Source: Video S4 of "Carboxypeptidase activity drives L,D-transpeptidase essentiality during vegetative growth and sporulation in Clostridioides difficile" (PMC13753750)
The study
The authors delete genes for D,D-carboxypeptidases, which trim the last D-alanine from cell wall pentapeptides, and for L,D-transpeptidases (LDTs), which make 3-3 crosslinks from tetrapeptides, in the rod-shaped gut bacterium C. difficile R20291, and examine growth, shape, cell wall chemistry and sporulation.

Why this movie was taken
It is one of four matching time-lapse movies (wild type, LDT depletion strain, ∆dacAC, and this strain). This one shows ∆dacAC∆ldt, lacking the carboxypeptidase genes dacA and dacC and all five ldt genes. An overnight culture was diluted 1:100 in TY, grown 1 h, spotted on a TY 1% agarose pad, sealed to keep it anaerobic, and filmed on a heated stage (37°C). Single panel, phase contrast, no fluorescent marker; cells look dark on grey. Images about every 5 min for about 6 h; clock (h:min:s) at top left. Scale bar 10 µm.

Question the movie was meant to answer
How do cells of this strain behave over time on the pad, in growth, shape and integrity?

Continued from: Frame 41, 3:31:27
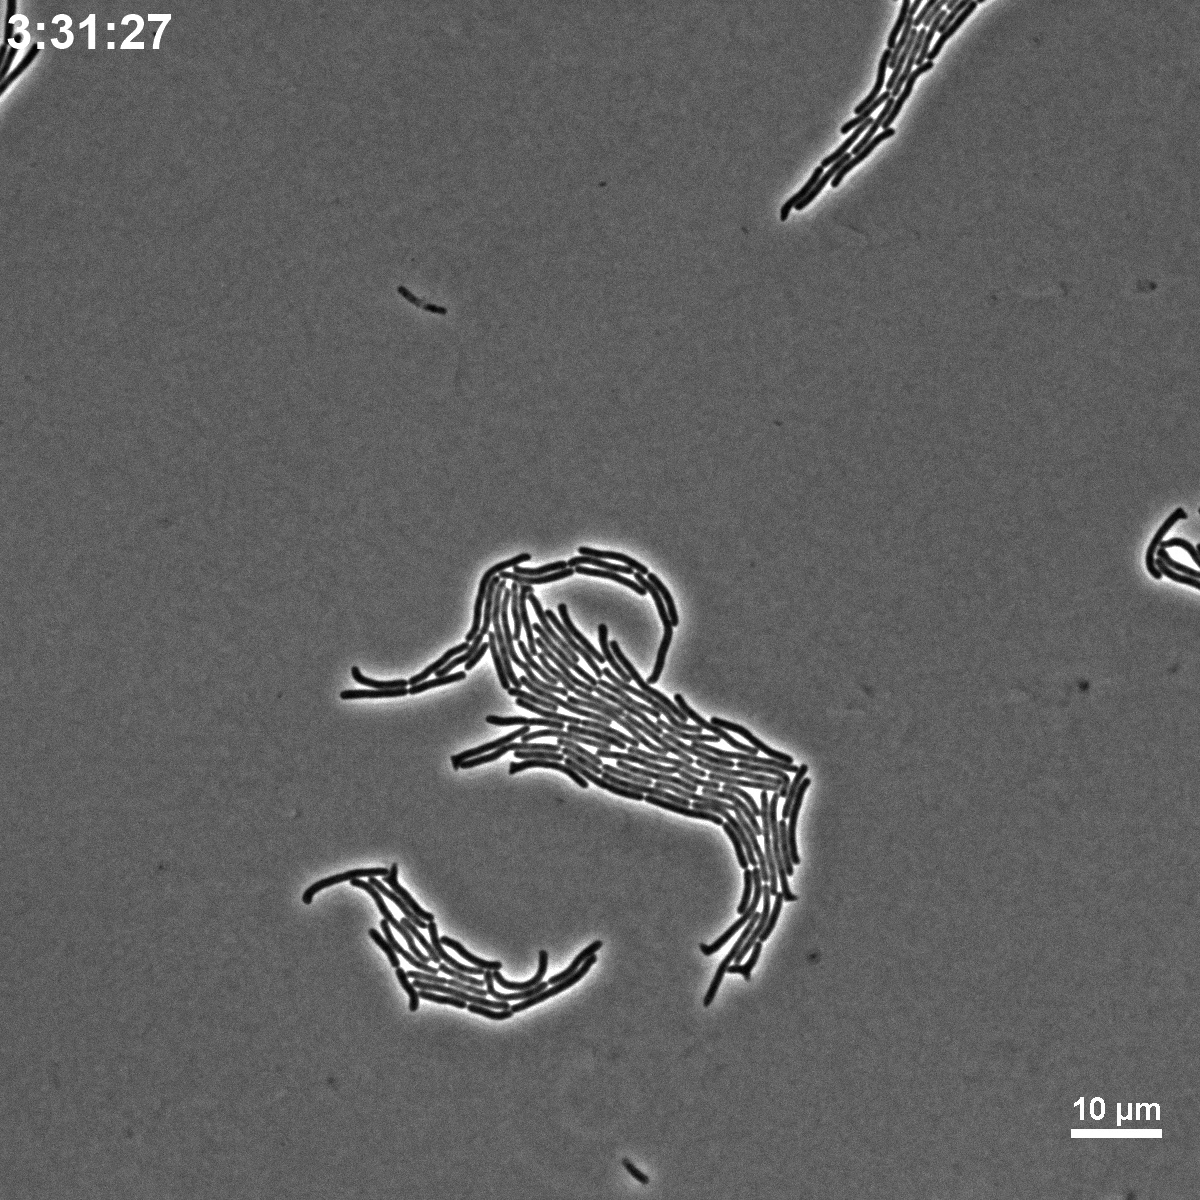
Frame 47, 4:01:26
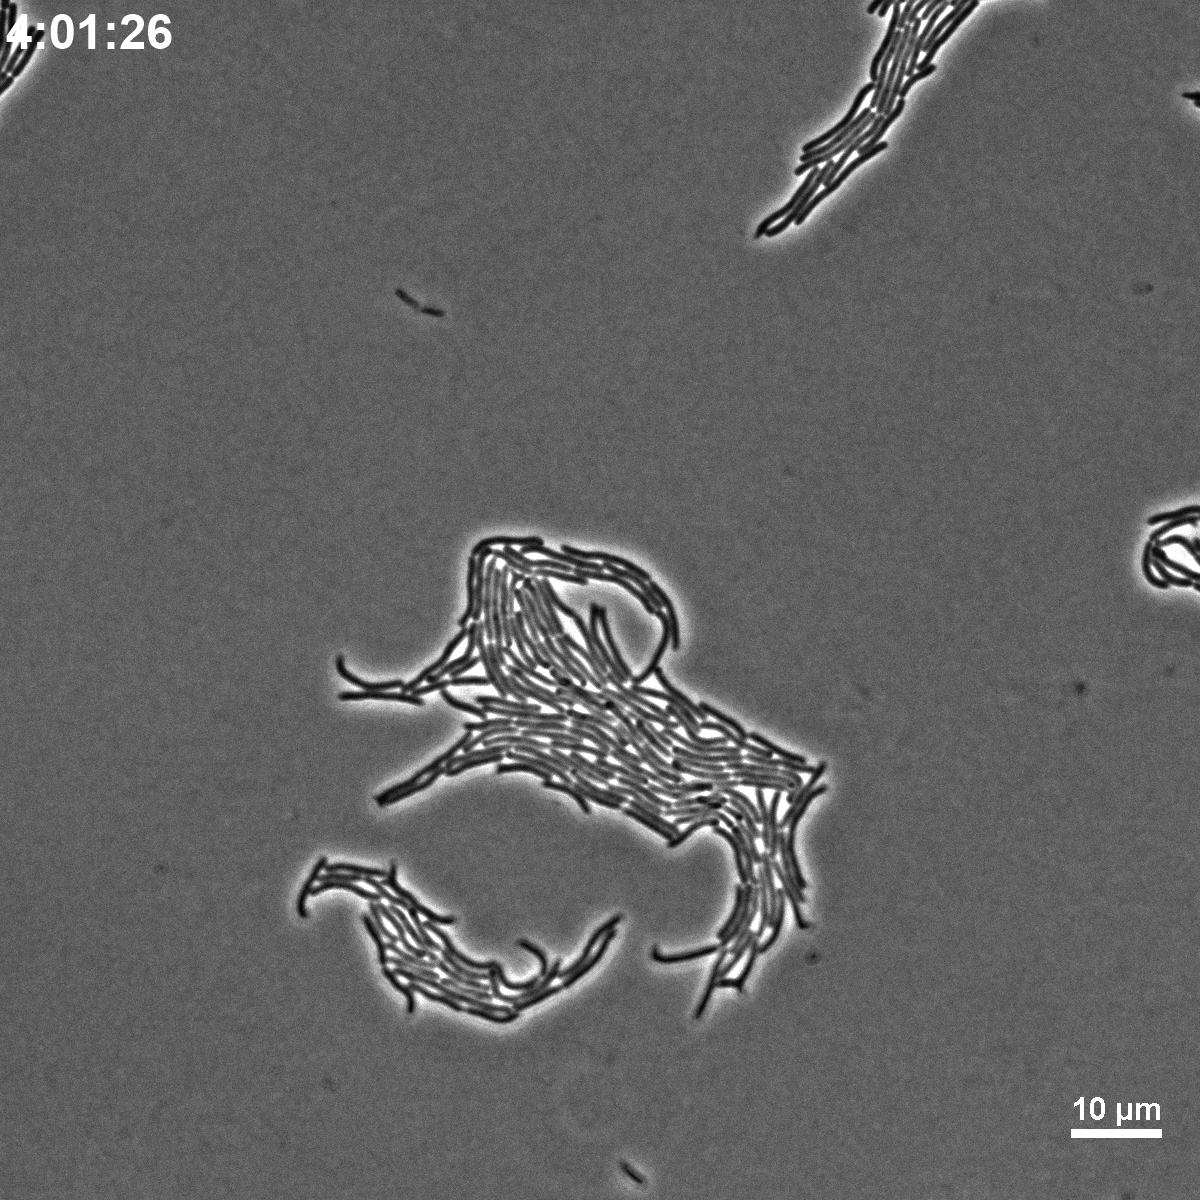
The raft's cells are still growing intact, but crowding has probably begun to push some out of the single layer. Short, very dark patches appear inside the raft from about 3:41–3:46, first near the bend into its trailing arm, and are larger and more numerous by 4:01. They are most simply explained by cells tilting or climbing over neighbours, since lysis should leave pale ghosts. Beside the bend, the raft's inner flank buckles outward into a sharp corner after about 3:51, consistent with compressive stress released both in plane and upward.

Free edges yield more readily. The lower-left prong with a flared pole advances about 9 µm without its tip bursting, probably driven by growth and sliding behind it. A hooked cell swings out from the trailing arm, and the lower colony's curled cell tightens toward a ring.

The two isolated rods remain non-growing, and the uppermost's pale middle persists.

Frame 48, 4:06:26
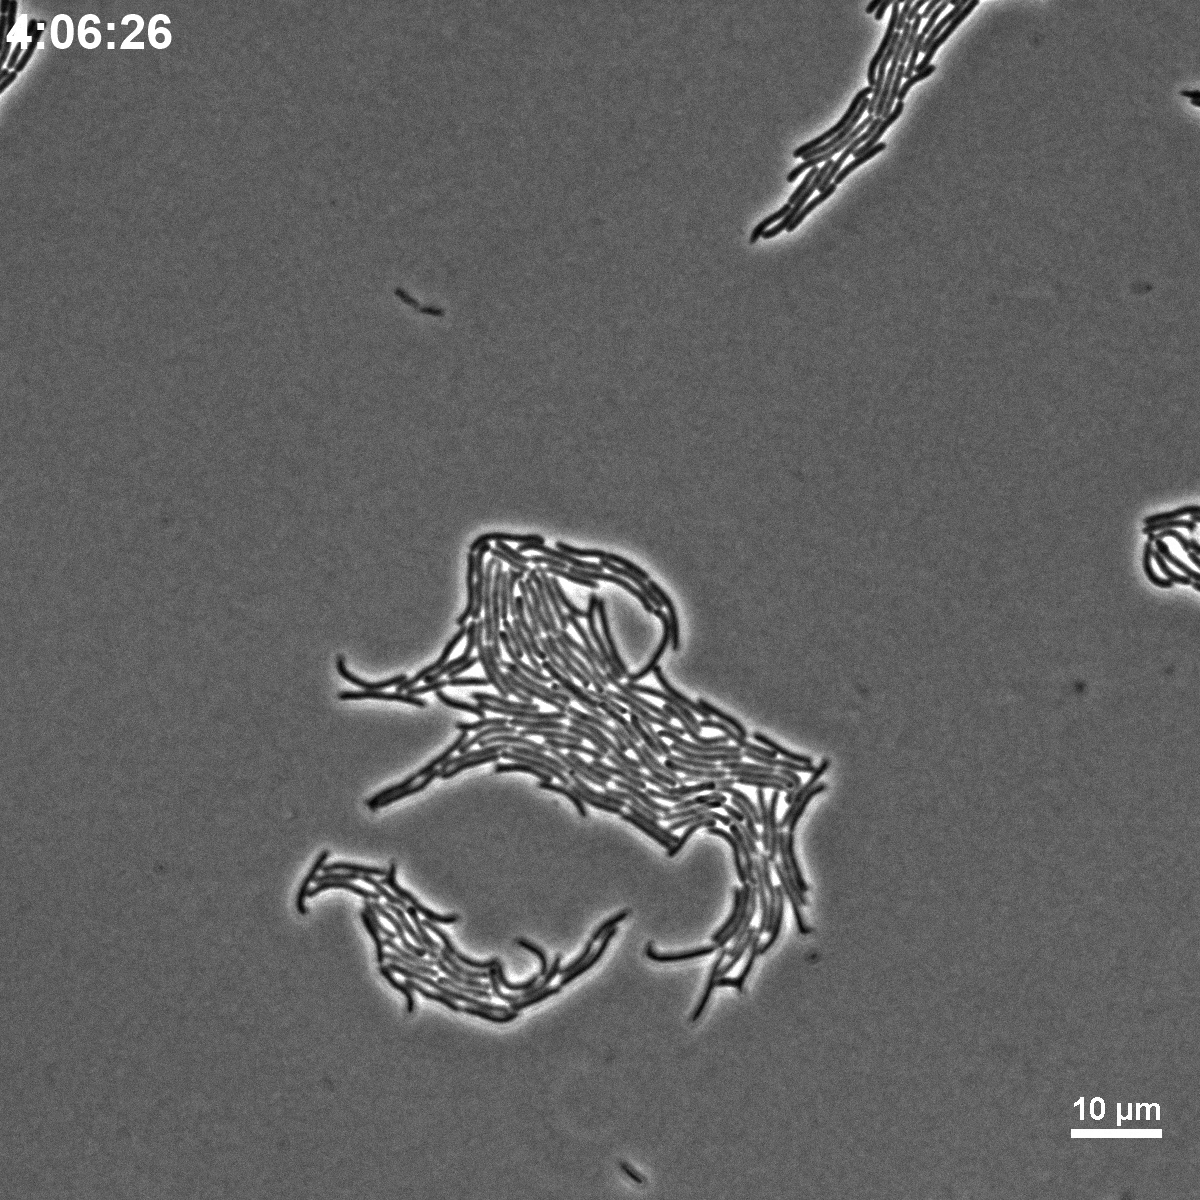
The cells stay intact and keep elongating, and over these five minutes the raft takes up much of the added length by packing into free space. Its block of parallel cells swells into the enclosed pocket, and one bowed cell on its flank closes most of the gap to the paired cells projecting there, whose tips also move about 1 µm further in. The pocket's open side probably offers less resistance than the packed interior.

The outer tips advance only about 0.5–1 µm, including the flared prong, which is still unburst. The lower colony's curled cell hardly changes, so its tightening has stalled.

Short, very dark spots persist beside the bend and now speckle more of the raft's centre. This supports growing vertical crowding, with cells probably tilting, and no ghosts appear.

The two isolated rods do not grow. The uppermost's dark halves now meet at an angle across its pale middle, so the wall is probably parting at a former septum. Its abrupt shortening in the first ten minutes and steady fading since then make this the decay of a dead cell, not an arrested division.

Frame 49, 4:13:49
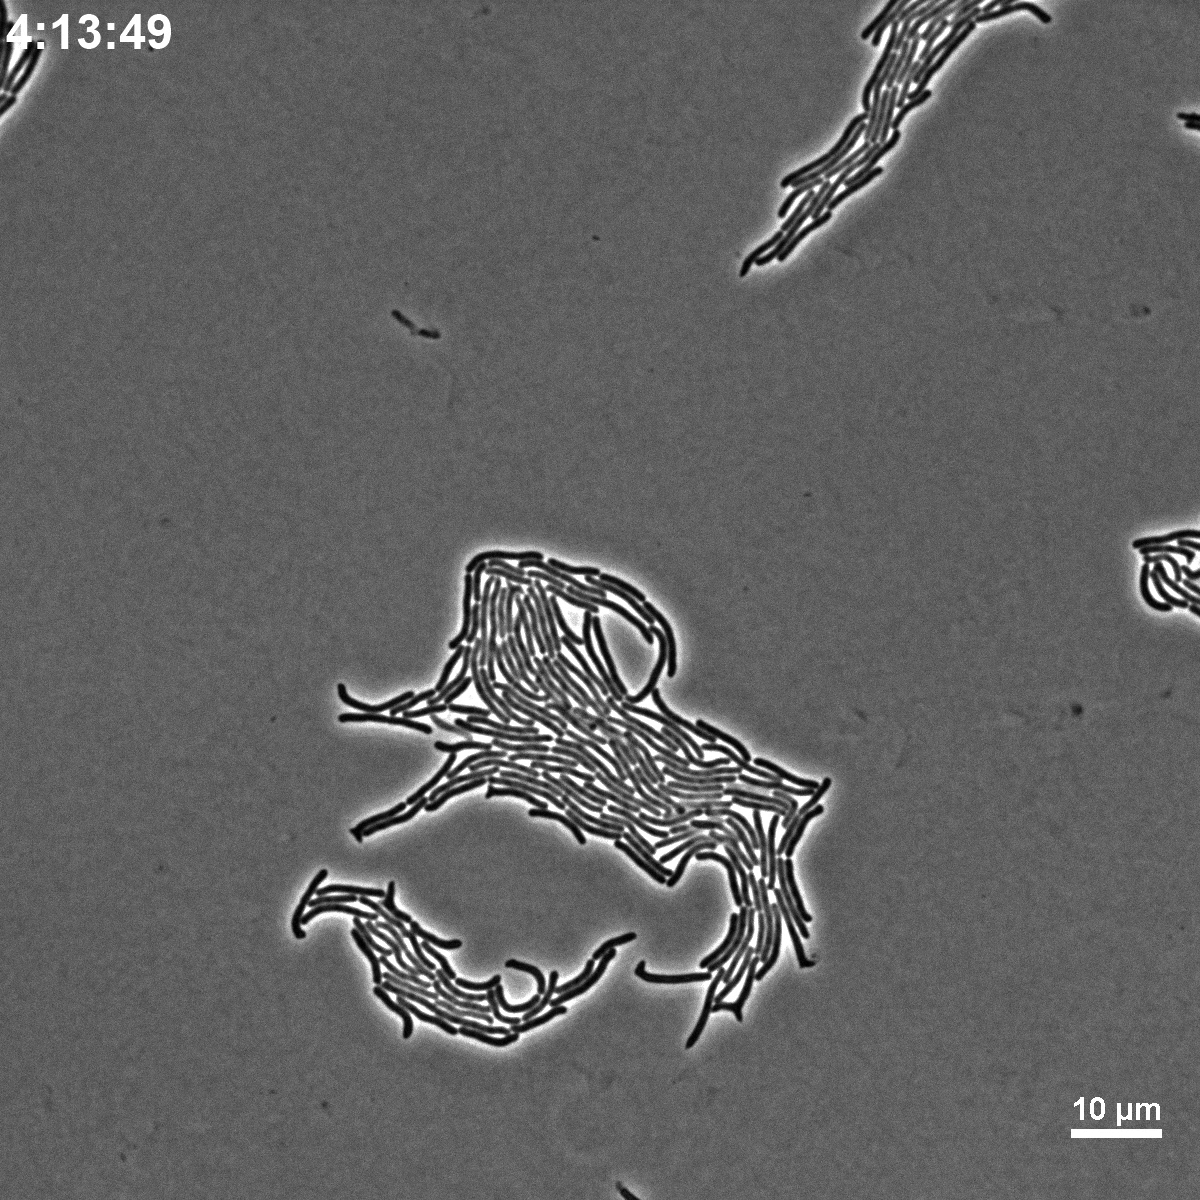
At least one cell in the raft has probably lysed, the first convincing sign of integrity failure among the growing cells. At the base of the left-hand prong, a rod about 5 µm long that was phase-dark at 4:06 is now a faint grey outline, while its neighbours look darker in the sharper focus. Defocus would not fade a single cell, so it has probably lost cytoplasm through a torn wall or membrane. Whether weak crosslinking, excess autolysin activity or something else caused this cannot be told. Smudged grey cells in the raft's centre may be further failures, but overlap makes them uncertain.

Most of the short dark spots disappear with refocusing, so my reading of them all as tilting or climbing cells was too confident; a few near the bend and centre remain.

The other cells still grow: after allowing for drift, the flared prong and the lower colony's right-hand tip each advance a little over 1 µm. Flared poles remain unburst, so lysis has not begun visibly at those defects. The isolated rods remain non-growing.

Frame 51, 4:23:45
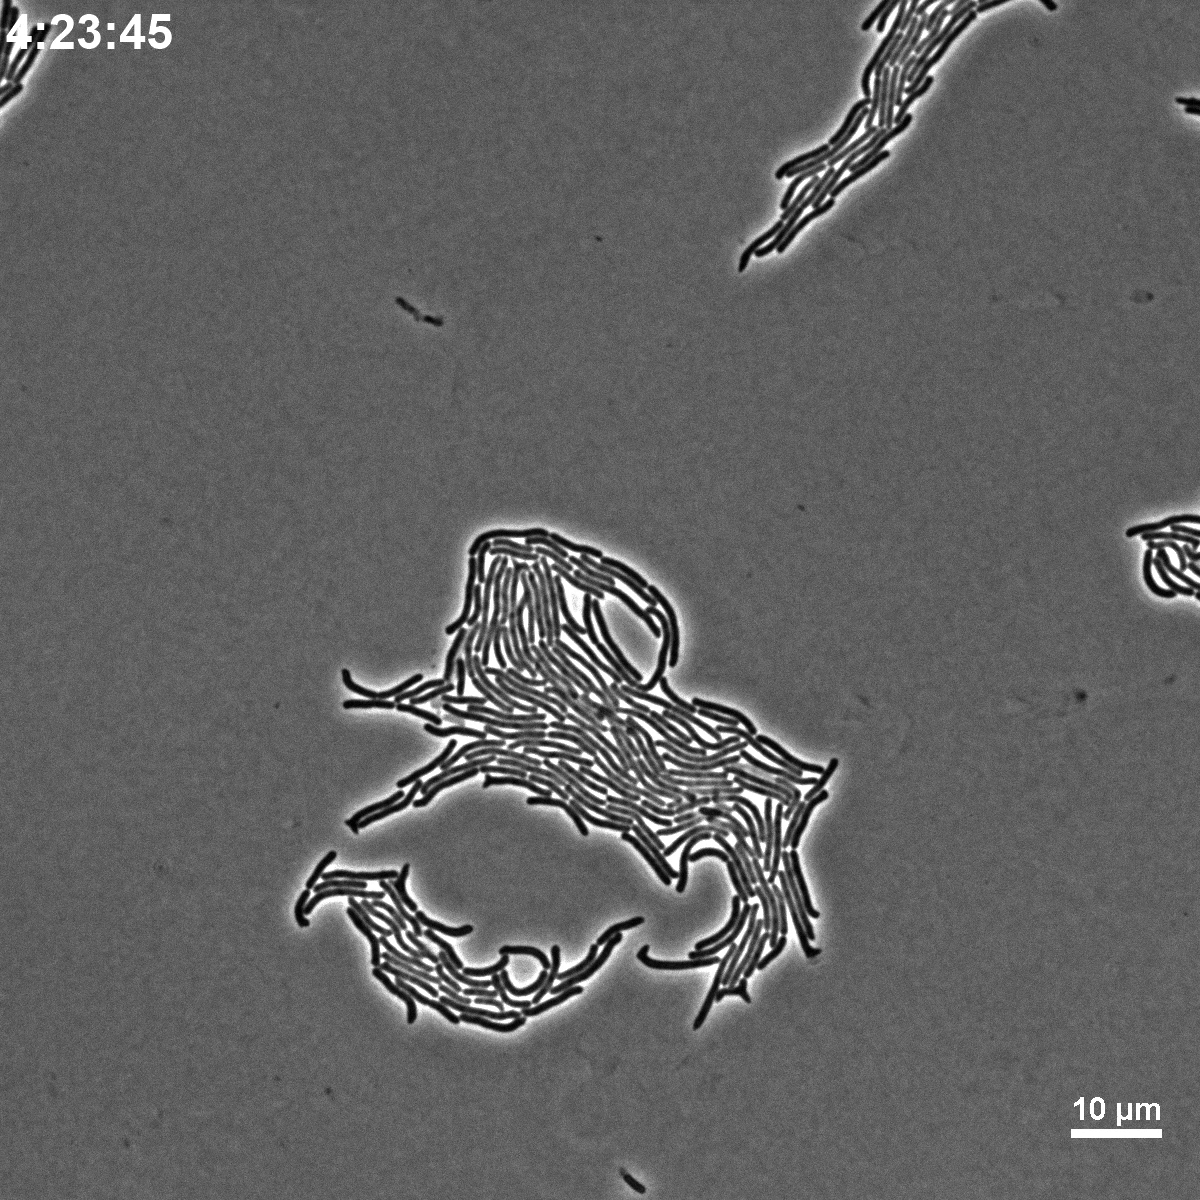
At the base of the left-hand prong, the faded rod now looks like a lysed cell breaking down: its outline has shrunk to a pale smear by 4:18 and to faint remnants by 4:23, while dark neighbours shift into its space. This strengthens the lysis reading, since a living but defocused cell should have recovered its contrast. Loss of turgor probably let neighbouring cells push the remains aside. Allowing for drift, this prong's tips do not advance.

Failure remains local, because the surrounding cells stay dark and keep growing. The raft's upper edge and flared prong each move out about 1 µm, and the flared pole has not burst. Smudged patches persist in the raft's centre and toward its bend, but crowding still leaves further lysis unproven.

The lower colony's curled cell resumes tightening and almost closes a ring against its neighbour, so "stalled" at 4:06 described only a pause; constrained elongation is the likely driver. The isolated rods still do not grow.

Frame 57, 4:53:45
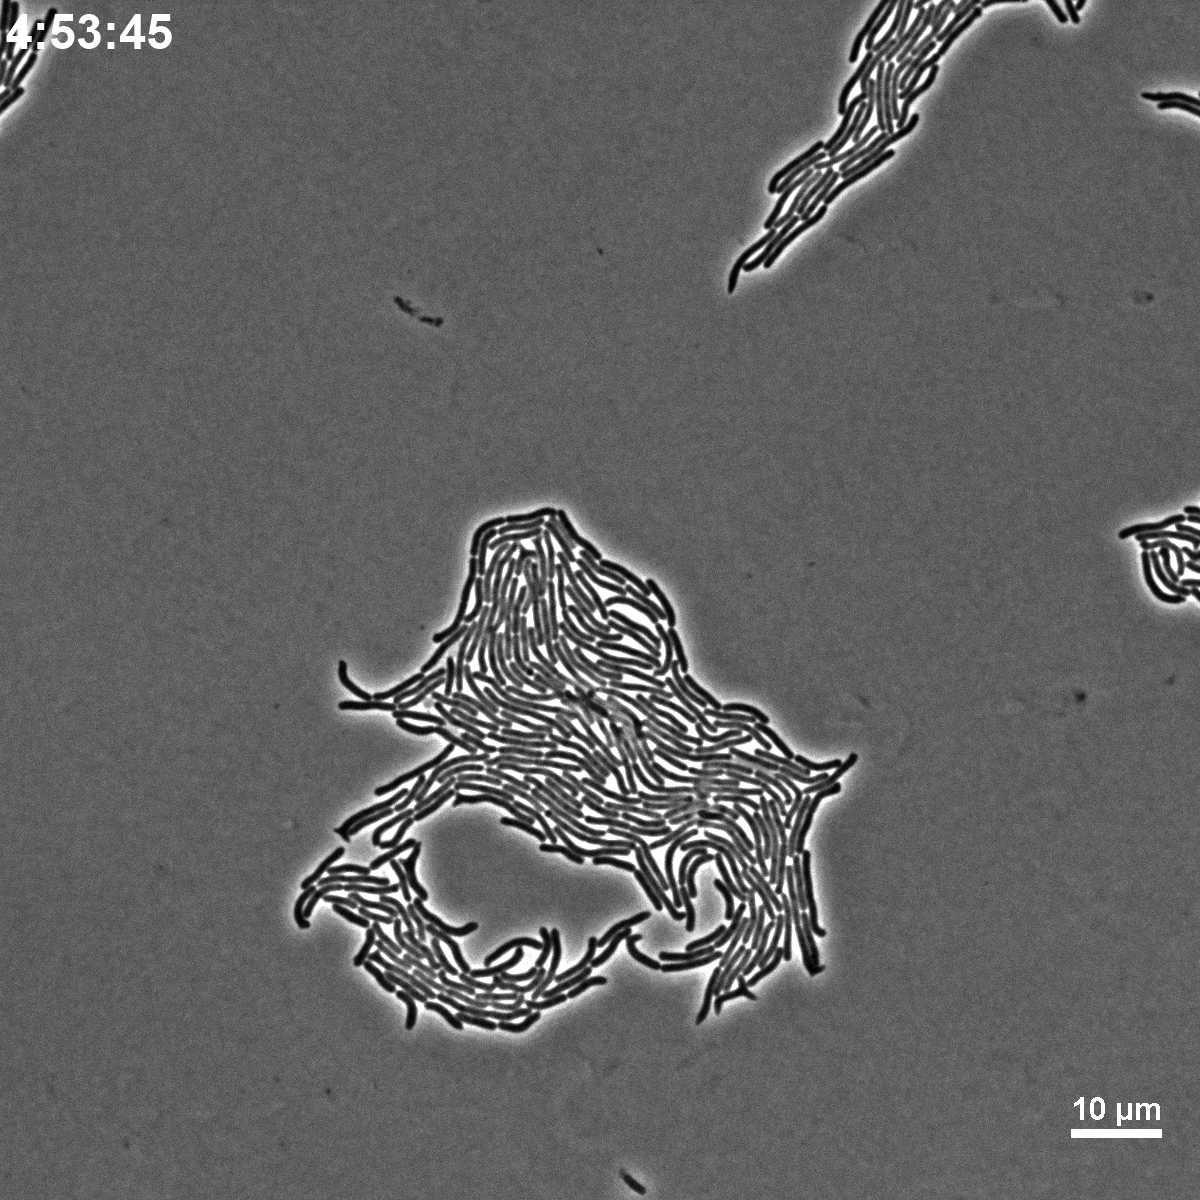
Most cells keep growing and dividing, but the raft loses another cell. Just beneath the flank at its top corner, a rod about 4 µm long is dark at 4:43 and pale grey at 4:48 and 4:53, while cells on either side keep their contrast. As with the left-hand prong, a change this fast in one cell points to lost cytoplasm through failed wall or membrane.

Growth is now mostly fed into enclosed spaces. The raft's outer tips advance only about 1–3 µm in 30 minutes, while its parallel cells and bowed flank steadily squeeze the pocket down to narrow slits. The footprint gains perhaps a quarter, equivalent to a doubling time near 100 minutes, so growth has probably slowed, although some cells may also be leaving the layer.

That second possibility gains support: a dark, irregular streak in the raft's centre persists and lengthens to roughly 8 µm, beside smudged grey cells. Overlapping or tilted cells explain it best, although lysed cells could be mixed in.

The lower colony's ring never fully closes. It collapses as cells press into it, and the colony now meets the raft at both ends. Its flared poles remain unburst.

The uppermost rod now looks patchier and more broken, as expected of a dead cell breaking down; the lowest rod is unchanged.

